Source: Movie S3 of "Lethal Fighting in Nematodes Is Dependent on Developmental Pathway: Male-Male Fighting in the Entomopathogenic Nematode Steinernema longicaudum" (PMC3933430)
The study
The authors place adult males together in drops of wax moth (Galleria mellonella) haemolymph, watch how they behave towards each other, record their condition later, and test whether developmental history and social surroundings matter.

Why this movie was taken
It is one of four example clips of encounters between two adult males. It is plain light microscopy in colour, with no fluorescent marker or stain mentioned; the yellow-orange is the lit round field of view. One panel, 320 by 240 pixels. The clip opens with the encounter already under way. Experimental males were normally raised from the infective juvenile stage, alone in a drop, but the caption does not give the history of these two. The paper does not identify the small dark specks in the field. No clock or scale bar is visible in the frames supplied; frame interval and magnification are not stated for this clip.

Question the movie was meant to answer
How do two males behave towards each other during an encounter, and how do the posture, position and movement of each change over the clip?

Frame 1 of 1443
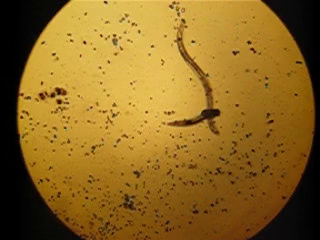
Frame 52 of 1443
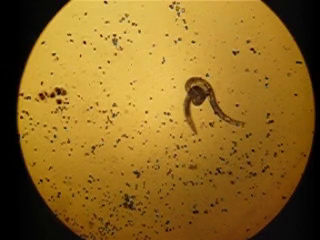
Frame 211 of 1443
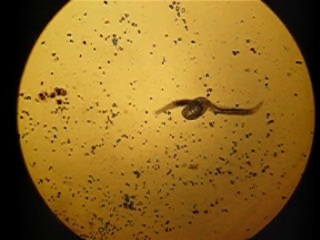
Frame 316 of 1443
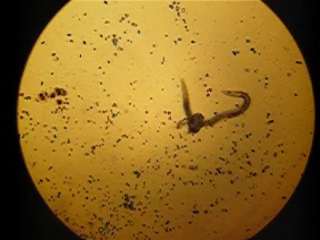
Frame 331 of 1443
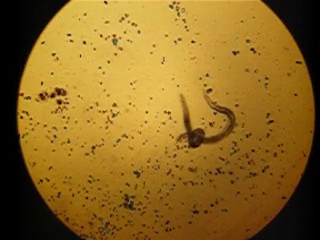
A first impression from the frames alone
His stroke stays slow after release, so mechanical restraint alone does not explain the slowing. Seen and timed in earlier notes: strokes take about 20-25 frames at the start, about 28 near 376-404, about 40 near 511-589 and about 65-70 near 922-1055. After release his tail closes into a ring at 1078, 1192 and 1252. Those intervals fit a cycle of about 57-60 frames if one closure between 1078 and 1192 was not sampled. Established knowledge: higher external load lowers nematode bending frequency, so removing the opponent should speed him up if load were the cause. Inference: the persistent slowness fits fatigue, injury or a change to slower cruising after an escape thrash. The winner may therefore also pay a cost.

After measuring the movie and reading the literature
Winning worm speeds up once free
In this one clip the winning male does not stay slow after the fight: his strokes take about 65 frames just before the worms part and about 28 frames once he is free, close to his own opening rate.

The tests that would establish cause (passive tethering, the same male before any fight, minutes of follow-up) cannot be run on these clips, and sudden recovery at release was not seen in either of two other winners whose rate could be read. What follows is about one male.

The first reader proposed that the male who swims away in Movie S3 keeps a slow stroke after release, so that fatigue, injury or slow cruising explains the slowing. The premise fails when every available frame is used.

Before release the timings are roughly right. The opening stroke lasts about 23.5 frames (only 1.5 cycles). Curls near 415-616 come every 30-45 frames (by eye). Between 880 and 1066 head bends come every 63-72 frames. This is no steady decline: the head is nearly still at about 73-250 and 670-790.

The tail parts from the opponent at 1066-1069. Strokes spanning the parting take 42-54 frames; then 8 of 8 peak intervals are 24-33 frames, mean 28.5, and troughs agree. The periodogram for 1090-1240 gives 26 frames; that for 1090-1345 gives 33.5 at low power, with the head at the field edge late on. Each is about half the attached period or less.

The reader was misled by sparse frames. The tail closes into a ring only on some strokes, so gaps of 114 and 60 frames span about four and two strokes. The reader's own refuting outcome, a return to near the opening rate soon after 1078, is what happens.

Seen: the faster stroke after parting. Untested: why. Drag, tail anchorage, a holding state or a short escape burst all remain. Against load alone, he strokes fast while attached at the opening and slowly up to 1066 although the coil looks loose from about 1006. That load slows undulation is already known in C. elegans.

Whether the freed rate is 'normal' is uncertain. One unfought S2 male takes about 24 frames (by eye), but an unchecked track of an unfought S1 male gave 33-49. The S2 winner, beside his victim, takes roughly 30-50 frames with pauses and the S4 survivor roughly 30-45. Slow strokes therefore occur without attachment, and a cost to some winners is not excluded; this clip gives it no support.

The paper says only that 'the victor leaves'; victors nearly all survived and were fertile. The title claim is a sampling error; what remains is ordinary swimming after release.

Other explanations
1. Persistent fatigue or injury (the first reader's view): predicts slow strokes after 1069; 24-33-frame peak intervals were measured (8 of 8). About 5% as the main cause here. A small leftover slowing is not excluded. The slow S2 and S4 winners are compatible with a cost in those animals, but also with inspecting a victim or ordinary variation.
2. Slow cruising after an escape thrash: fails for the same reason; about 3%.
3. Escape burst: the fast strokes are a response to separation, not a return to normal. Not excluded; about 12%, raised because the unfought baseline is only 1 of 2 and follow-up is short.
4. Frame-rate or playback artefact: no repeated frames and no cut at 1066. Variable capture rate cannot be excluded from the file; under 3%.
5. Worms swapped by the tracker: overlays and strips from 880 on show the same worm; under 2%.

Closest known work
Nearest opened: PMC8560089 (opened, passages). It states that C. elegans undulation frequency falls as fluid viscosity rises (citing Berri 2009, Fang-Yen 2010). Same: slower under load. Differs: species, and viscosity instead of a gripping opponent. Nothing is left that I would claim as new beyond one timed example in S. longicaudum with cause untested.
PMC3933430 (opened): same movie; victor leaves, survives and is fertile; no stroke timing found.
PMC2834598 (opened, passages): C. elegans alternates swimming and quiescence in liquid; resembles the still phases, no fight.
PMC4103683 (search abstract only): post-coital lethargy in C. elegans males; no such lethargy seen here.
PMC4277086 (search abstract only): slower waves in more viscous media.

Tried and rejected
Tail-bend tracking as a second clock: locked onto the still loser until 1135, discarded. Automated head tracking in S1, S2, S4: the S2 'left' track ended on the right worm and the S4 track stopped at 61, discarded; the S1 track (peak intervals 49, 33; trough intervals 38, 44, 36) was not visually checked and is reported as a result against my baseline. The S2 automatic track gave irregular intervals (15-68 frames) and was replaced by reading frames by eye. Whole-component tracking was broken up by contacts. The a check tracker followed the wrong worm for about 55-520 and was restarted by hand in a check. Passive tethering, pre-fight rate of this male and long follow-up: not possible with these clips.

